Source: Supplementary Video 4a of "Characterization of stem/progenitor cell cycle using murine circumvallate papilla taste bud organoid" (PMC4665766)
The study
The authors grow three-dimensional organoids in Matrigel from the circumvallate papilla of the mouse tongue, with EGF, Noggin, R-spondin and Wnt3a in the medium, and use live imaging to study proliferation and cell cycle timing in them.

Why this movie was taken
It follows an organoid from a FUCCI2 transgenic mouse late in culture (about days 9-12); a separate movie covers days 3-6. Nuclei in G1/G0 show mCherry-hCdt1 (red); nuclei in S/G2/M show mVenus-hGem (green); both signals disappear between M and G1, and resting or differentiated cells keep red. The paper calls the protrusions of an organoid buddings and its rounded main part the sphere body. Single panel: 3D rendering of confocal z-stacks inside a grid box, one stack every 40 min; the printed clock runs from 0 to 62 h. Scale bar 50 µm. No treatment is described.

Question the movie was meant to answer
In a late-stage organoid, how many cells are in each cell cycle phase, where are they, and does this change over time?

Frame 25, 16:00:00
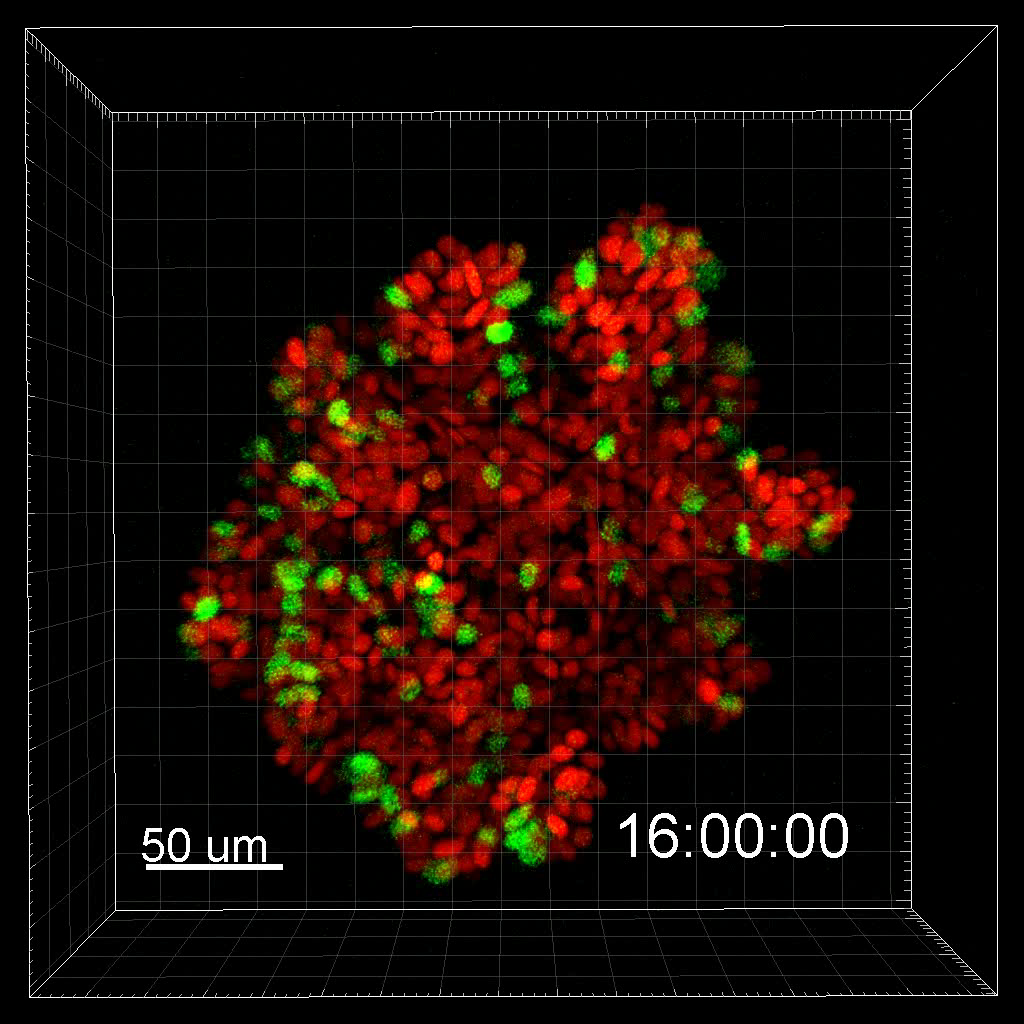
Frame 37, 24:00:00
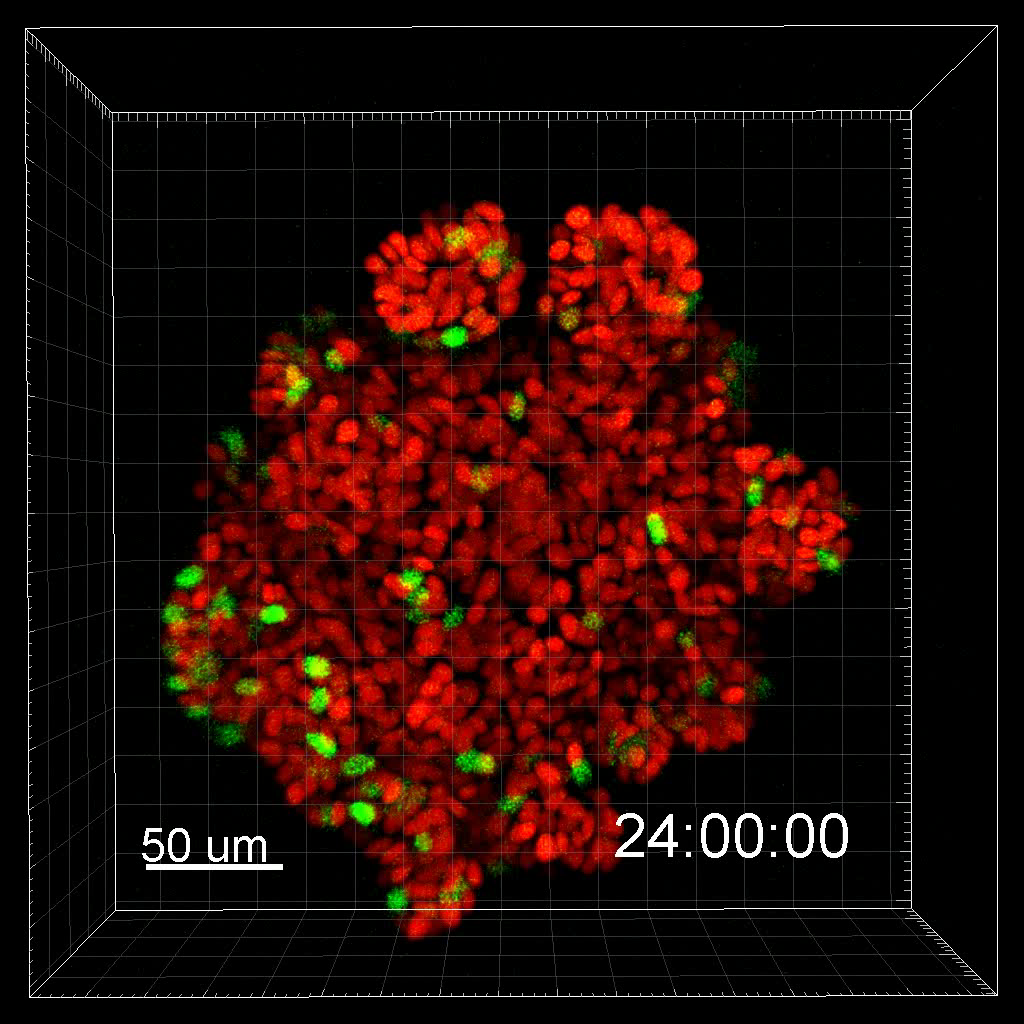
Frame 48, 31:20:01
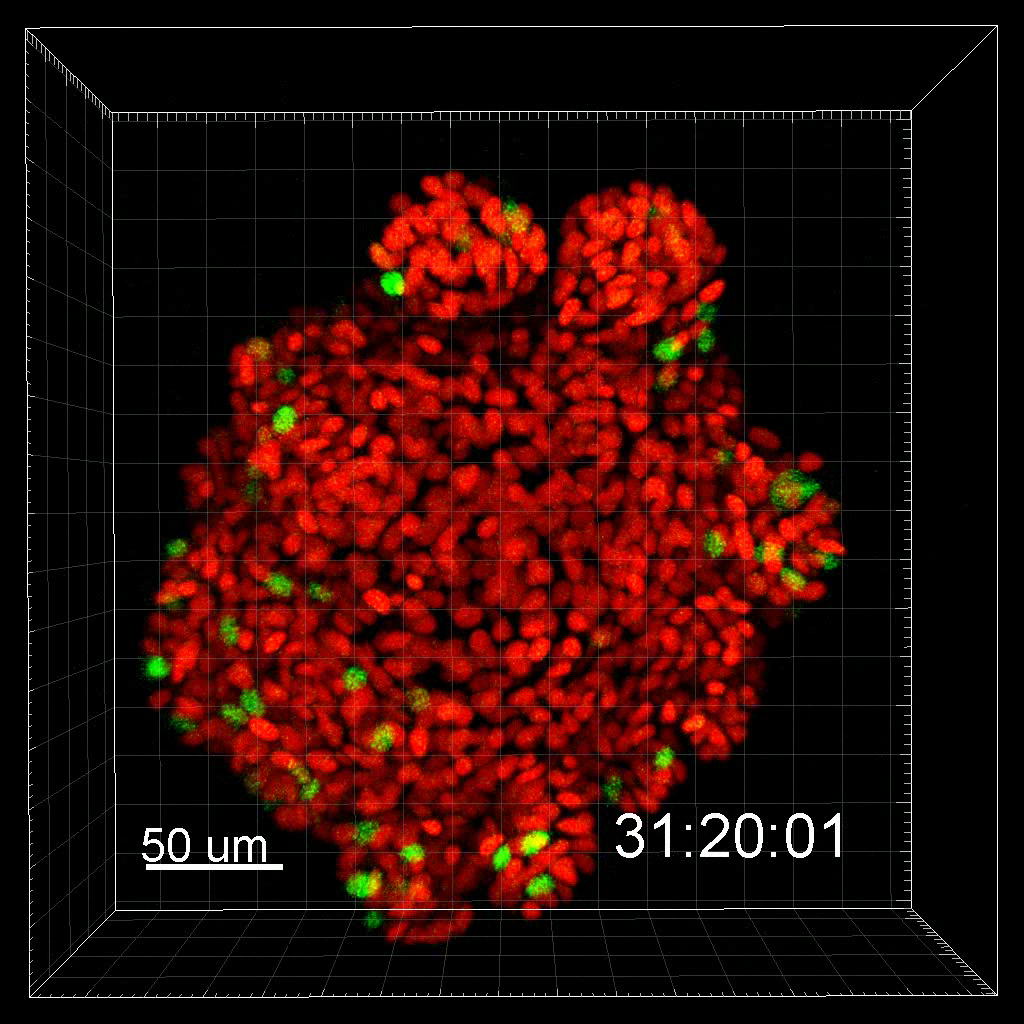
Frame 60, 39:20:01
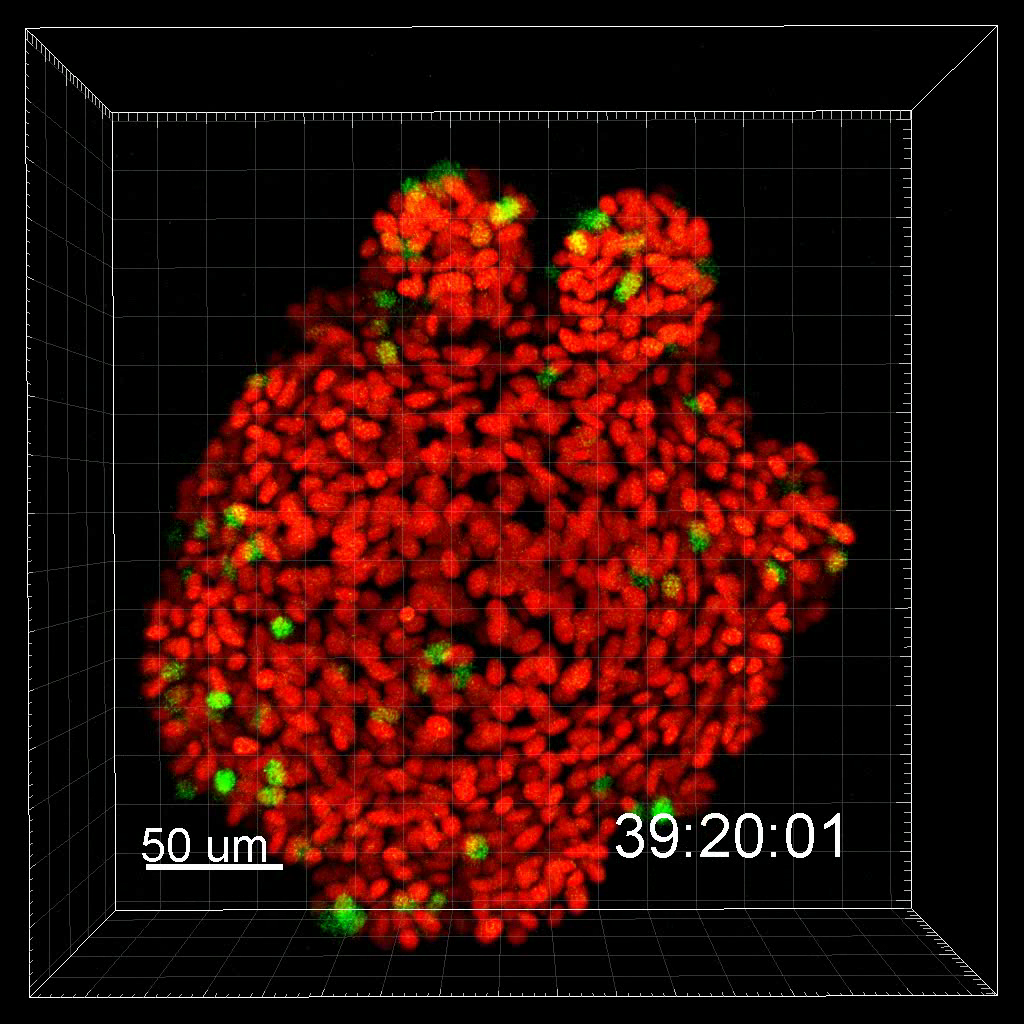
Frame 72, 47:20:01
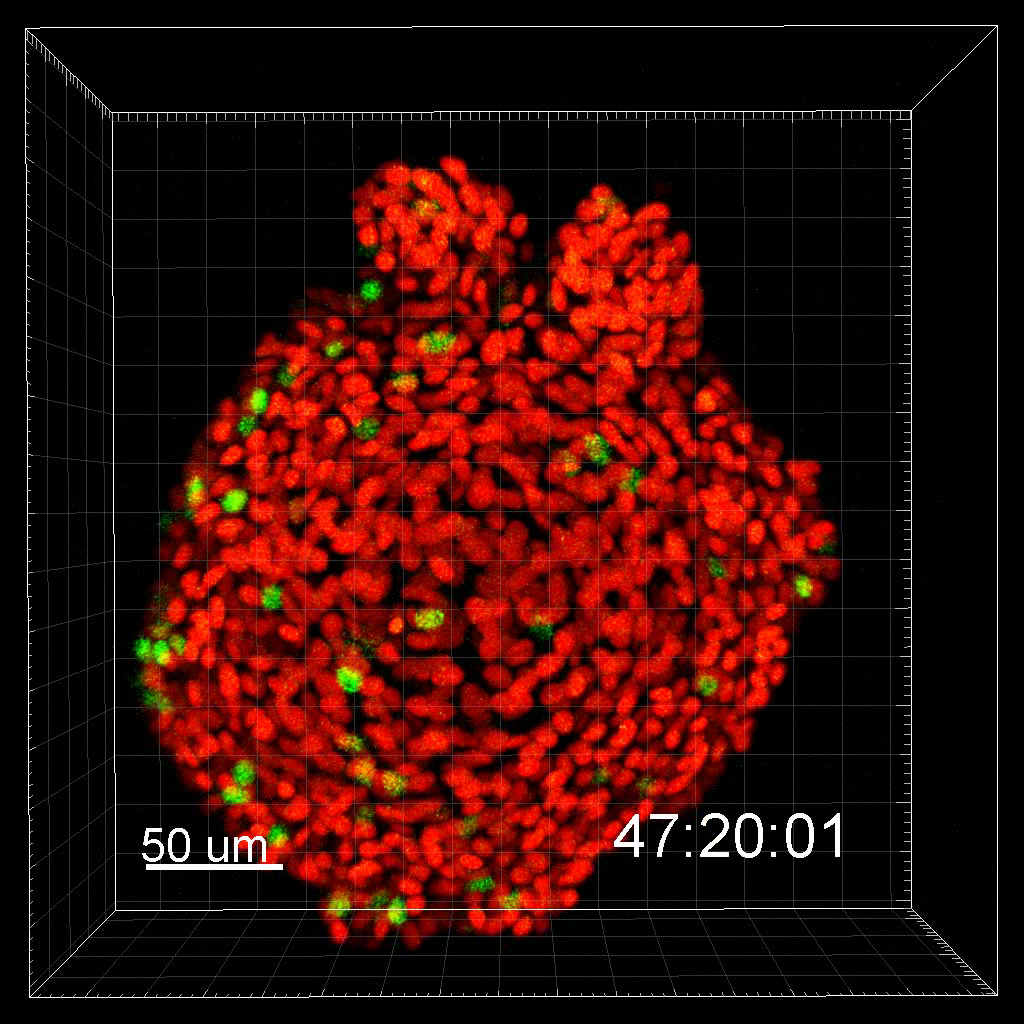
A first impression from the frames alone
Persistent rotation of a budding that fades before the movie ends. Seen: hGem nuclei travel around the rim with their hCdt1 neighbours from about 16 to 31 h. The motion becomes irregular and has stopped by about 45 h, while the budding changes from a round ball to a more elongated lobe with a broad base. Known: rotation is described in mammary acini. Here the rotating unit is a budding still attached to a larger body, so cells must shear past the neck. Inference: rotation may need a rounded, narrow-necked budding and stop when its base widens or its cells differentiate.

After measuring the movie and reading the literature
A taste organoid bud spins, then stops
In a single mouse taste organoid, one ball-shaped outgrowth was seen with its cells circling together in one direction for about a day while the main body stayed still, and the circling then died away; why it stopped was not tested.

What this movie cannot tell comes first: why the motion stops. Neck width could not be resolved, cell density was not measured in 3D, nothing was perturbed, and strong rotation is seen in one budding of one organoid.

That rotation is real. In the upper left budding, green and red nuclei travel together counter-clockwise. Polar correlation gives a median of 12 degrees per 40 minutes in frames 15-36 and 17 in frames 37-48, falling to 5 and then 2. About 1.6 turns are summed. Discs in the body give about zero by two methods (6 and 12 discs), and an angle-time plot shows slanted streaks in the budding but near-vertical ones in the body. The authors' tracked spots, linked by me, turn at 6-9 degrees per step until frame 48 and then show no net rotation. They are slower than the correlation estimate, so the exact speed and any late drift are uncertain. Sustained rotation starts near 9 hours, earlier than first read, and slows mainly at 33-36 hours.

Results against a general rule: the neighbouring budding turned only weakly and irregularly, other edge regions gave small flow of either sign, and 0 of 2 buddings in Video 2 rotated in plane. That movie has no positive control.

The first reader's idea, that a narrow neck permits rotation and a widening base ends it, is neither supported nor excluded. The width ratio rose as rotation slowed, but was higher still earlier during rotation and lowest after the stop. My preferred cause, crowding and maturation, is inference at 0.35. Organoid cell number rises and hGem falls (Fig. 5f), and green signal in the budding vanishes after frame 73. However, red signal there had levelled off while rotation was fastest, and green was still present as it slowed. Light damage is untested.

The paper draws these circular tracks in Fig. 7a and Video 5 and describes movement along the outer layer, faster in buddings. In what I read it does not name rotation or its fading. I viewed Figs. 5 and 7; Fig. 6 and the supplementary figures were not viewed.

Rotation of an attached, rounded unit is already known from alveoli on human mammary organoid branches (PMC10903482, passages read). What is left is a new tissue and a limited duration, n = 1. Tracking many buddings in 3D, with neck width, density and light dose measured, would test the cause.

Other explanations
(1) Neck or shape control, as the first reader inferred, 0.25. For: fastest when the budding looks like a ball (frames 37-48), and base/maximum width rises 1.15 to 1.45 over frames 49-60 as it slows. Against: the ratio was highest (1.76) at frames 31-36 while turning and lowest (0.96-1.03) after the stop; the neighbouring budding and 2 Video 2 buddings look rounded but rotate weakly or not in plane. The measure did not resolve a neck, so this is neither supported nor excluded.
(2) Photodamage or loss of motility over 62 h imaging, 0.2: no unexposed control.
(3) Rotation continuing about a tilted axis or in hidden depth, 0.1. For: the view is a projection. Against: late streaks become near-vertical and polar correlation is 0.8-0.95 at near-zero angle after frame 80.
(4) Drift or turning of the whole organoid, under 0.02: body controls near 0.
(5) Display saturation hiding late motion, 0.05: nuclei remain resolved.
The stop may have more than one cause.

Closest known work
PMC10903482 (opened at passages) is nearest: alveoli still attached to branches of human mammary organoids rotate persistently (n = 20 analysed; 45% clockwise, 50% counter-clockwise, 5% reversals), by optical flow and cell tracks. Same: collective rotation of a rounded end unit attached to a larger organoid. Differs: mammary tissue in collagen, speeds up to 1 um/min, persistence reported. Left as new: one taste organoid budding in Matrigel, and its fading within the movie.
Abstracts only, not opened: PMC6514079 (whole chicken intestinal organoids rotate in Matrigel), PMC5720821 (fly egg chamber rotation), PMC4686989 (model of coherent rotation under confinement). My searches reach openly licensed papers only.

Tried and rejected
Rejected: drift or whole-organoid turning (body controls). Inconclusive: neck widening (the silhouette measure did not resolve a neck), hGem decline and red filling as causes (timing mixed). Came out negative: repetition in Video 2 (0 of 2 buddings), strong rotation in the neighbouring budding. Weak tests: Videos 3a and 6a. Method limits: budding centres placed by hand; polar tracking failed at frames 33 and 59; Video 5 linking used one fixed centre. A check returned nothing and was rerun as checks.

